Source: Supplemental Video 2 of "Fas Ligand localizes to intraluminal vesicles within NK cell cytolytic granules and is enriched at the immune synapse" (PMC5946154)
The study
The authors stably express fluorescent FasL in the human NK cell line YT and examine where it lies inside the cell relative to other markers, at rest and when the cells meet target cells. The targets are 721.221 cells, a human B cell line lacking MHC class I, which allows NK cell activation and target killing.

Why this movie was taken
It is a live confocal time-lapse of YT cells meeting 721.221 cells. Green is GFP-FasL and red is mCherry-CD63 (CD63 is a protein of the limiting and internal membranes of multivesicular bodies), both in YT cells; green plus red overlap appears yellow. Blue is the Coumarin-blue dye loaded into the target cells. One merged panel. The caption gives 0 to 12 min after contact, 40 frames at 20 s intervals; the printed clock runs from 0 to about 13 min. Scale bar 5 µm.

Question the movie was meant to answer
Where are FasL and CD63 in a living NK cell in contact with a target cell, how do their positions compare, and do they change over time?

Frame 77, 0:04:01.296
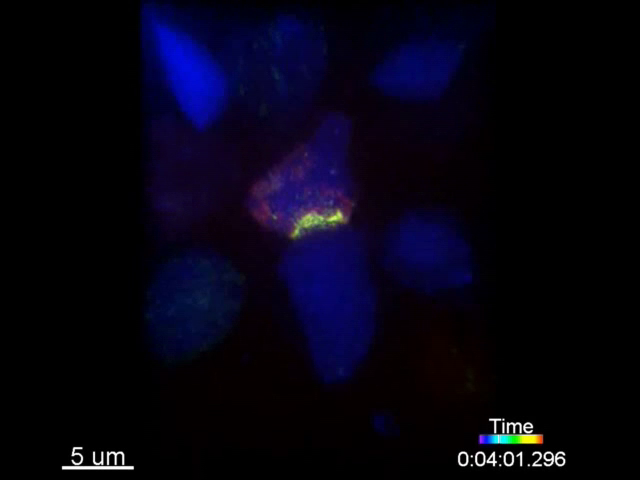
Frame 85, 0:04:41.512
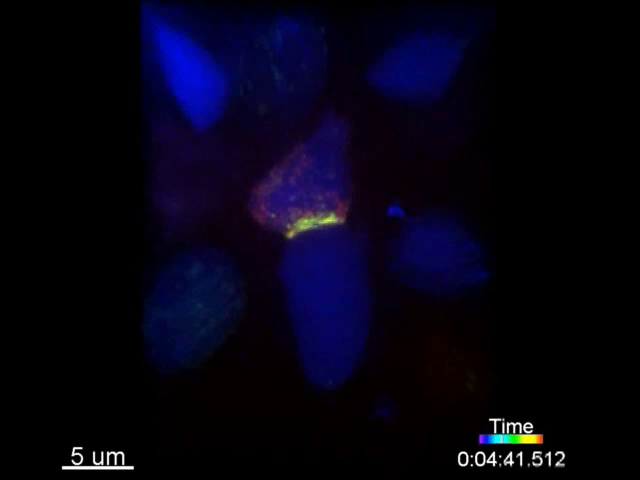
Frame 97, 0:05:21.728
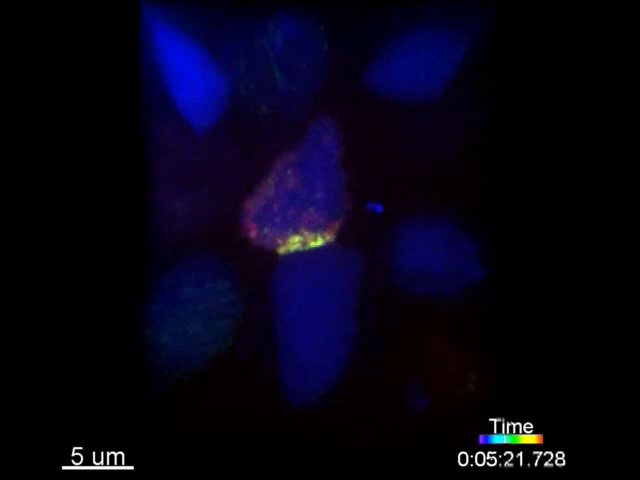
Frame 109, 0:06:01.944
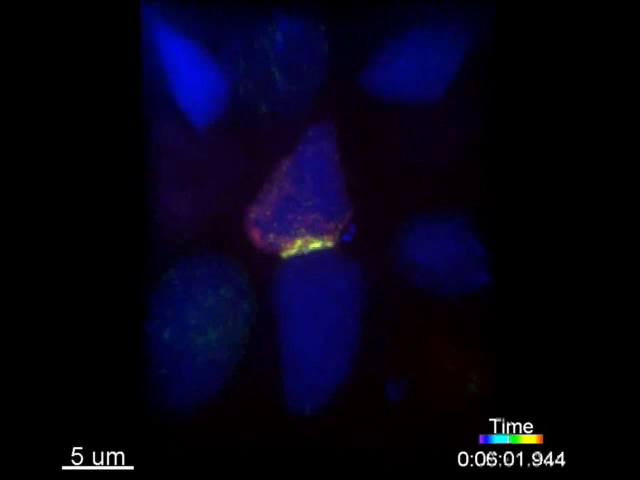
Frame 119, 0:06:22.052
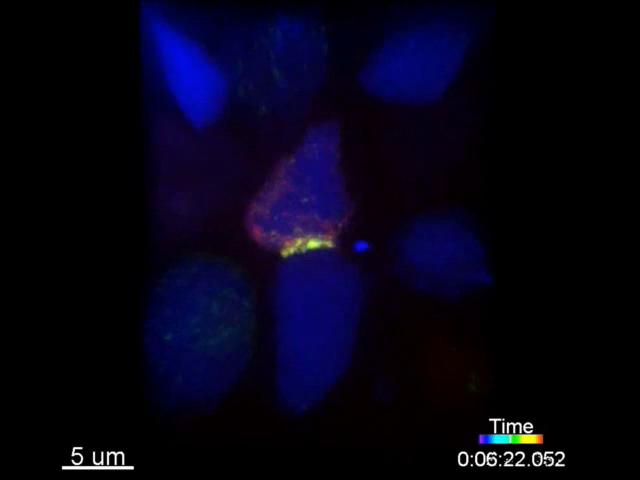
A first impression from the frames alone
Pool thickness may follow the push and pull of the synapse. Seen: the pool alternates between thin and thick layers within single 20 s steps without leaving the contact. Several thick states occur as the contact advances toward the target (5:01, 12:03). Several thin states occur as it moves back into the NK cell (7:22, 9:23, 11:43). The match is imperfect: at 4:01 the contact moved toward the NK cell and the pool loosened, and at 12:23 it advanced and the pool repacked. Inference: actomyosin flow or tension at the synapse may squeeze granules against the membrane and then release them, so docking distance would be mechanically gated. The notes list each change but do not test this link.

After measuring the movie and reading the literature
Killer-cell granule layer: no shown link to motion
In one filmed killer cell the layer of organelles at the contact with its target does vary in thickness, with one clear jump, but across 28 time steps it thickened on advance and thinned on retreat only 14 times, as often as chance.

Two tests the claim needs cannot be run: separating a tilted contact from a loosened pool needs the unpublished z-stack, and assigning a cause needs actin and myosin data in this cell. What follows is motion and thickness in one conjugate.

When an NK cell grips its target, its FasL- and CD63-bearing organelles collect in a layer against the contact. The reader proposed that this layer loosens as the contact advances and packs as it retreats, through actomyosin force.

The layer does vary. I reduced the file to its 40 time points and measured thickness three ways. Most change is slow. One of 28 steps in the stated window stands out: at 12:03 the layer goes from 0.85 to 1.35 µm, then 1.07 µm, at every threshold tried. Of the reader's seven entries, five hold; at 11:43 the contact did not retreat, and at 4:01 the layer did not loosen.

The general link is not shown. With the dark cleft between the cells as an independent boundary, movement and thickness change agree in 14 of 28 window steps and 18 of 39 overall; only 6 of 15 advances thickened the layer. Rho in the window is 0.14, with a confidence interval of -0.25 to 0.49, so a weak link is not excluded. Some results point the other way: 8 of 11 window steps over 4 px agree, and thickness itself correlates with velocity over the whole movie (0.36-0.40), though this weakens to 0.16-0.28 in the window and to about zero without 5:01 and 12:03. At 8:02 a 10.2 px advance thinned the layer. The largest moves are partly the whole pair shifting.

The 12:03 pulse is unresolved. A shallower cleft and mottled, rounded front suggest an oblique view; a falling peak and the small size of simulated tilt effects suggest real loosening. Neighbour step changes and speed argue against focus drift and motion blur.

The one other movie has the opposite sign but is confounded. The source paper uses this movie for colocalization; Fig. S3 ends at 7 min. The nearest paper opened follows CD63 granules at CTL contacts at the same 20 s interval; NK work shows granules still arrive with myosin inhibited. I found no report of layer thickness following contact motion, and this movie does not establish it. Verdict: variable layer and one pulse seen; coupling unsupported; mechanism untested.

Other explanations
1. Mechanical gating by actomyosin, as proposed: about 10%. For: 5:01 and 12:03; 8 of 11 window steps over 4 px. Against: 14 of 28 steps overall, 8:02 thins on a 10.2 px advance, no cell-relative correlation that reaches significance with the independent boundary. No actin or myosin marker in this movie: untested.
2. A weak kinematic association with large moves, without mechanical gating (shared tilt, drift or shape change of the pair): about 25%. For: large-step counts and whole-movie thickness correlations with lab-frame velocity. Against: change in thickness not correlated.
3. For the single 12:03 step: tilt as main cause about 45%, true brief loosening about 45%, other 10%. Over all steps change in thickness goes with a shallower cleft (rho -0.42, p 0.008), but without 12:03 and 12:23 this is -0.32, p 0.051, and the cleft also shallows steadily with time (-0.71). Projection or slice is not stated.
4. Motion blur. Against: cleft depth and its change do not follow speed (rho -0.19, p 0.26; 0.02, p 0.92), nor does thickness in the window (0.21, p 0.28).
5. Global focus drift. Against: step changes in area of four unconnected neighbours (rho 0.03-0.14, p above 0.48) and background sharpness (0.08) do not follow thickness change; one neighbour's area level does correlate inversely in the window (-0.43, p 0.02), which is a slow trend. About 5%.
6. Threshold, saturation or cross-fade. Against: threshold-robust, settled frames; at most 2 saturated green px in sampled frames from 4:01. About 2%.

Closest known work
Nearest opened: PMC4448150 (passages): CTLs with CD63-mCherry, 3D stacks every 20 s shown as MIPs; 85% of granules stay polarized for over 14 min after centrosome docking, 15% cycle back. Same: CD63 pool followed at a lytic contact. Differs: CTLs; no thickness against contact motion in the passages read. What would be new here is only that link, and it is not established.
PMC5835143 (opened, passages): NK92; myosin IIA supports actin clearances and degranulation, but granules still reach the synapse under blebbistatin. Differs: flat surface, nanoscale; speaks against simple myosin control of delivery.
PMC9184626 (opened, passages): CTL degranulation occurs where LFA-1 carries force. Differs: site of release, not pool thickness.
PMC3172219 (opened, passages): in activated NK cells two-thirds of granules lie within 250 nm of the surface. Differs: a static position, not change with contact motion.
PMC8966475 (opened, passages): CTL actomyosin, granule dynamics and traction by TIRF. No layer thickness in those passages.
PMC6599028 (not opened, abstract): pulsatile myosin II forces at an immune synapse; endocytosis.
Six searches gave no report of layer thickness following contact motion.

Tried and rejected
Three thickness metrics; boundaries from pool front, rear, centroid, blue cleft, target centroid, target tip and NK centroid; permutation, circular-shift and phase-randomised nulls; detrending; lags -4 to +4 (FWHM level, whole movie: 0.40 at lag 0, 0.42 at +1); removal of 5:01 and 12:03. On detrended thickness, one whole-movie value was significant (FWHM against pool front, 0.42, p 0.009); it is 0.30, p 0.13 in the window. Many tests, no correction. A first measure in movie 1 (0.89) was discarded because its rear edge was clipped, replaced by a check. Front-edge softness did not follow thickness change (0.13, p 0.43), but did follow thickness itself (0.27-0.50). False-positive rate of the correlation test under shuffling: 5%.

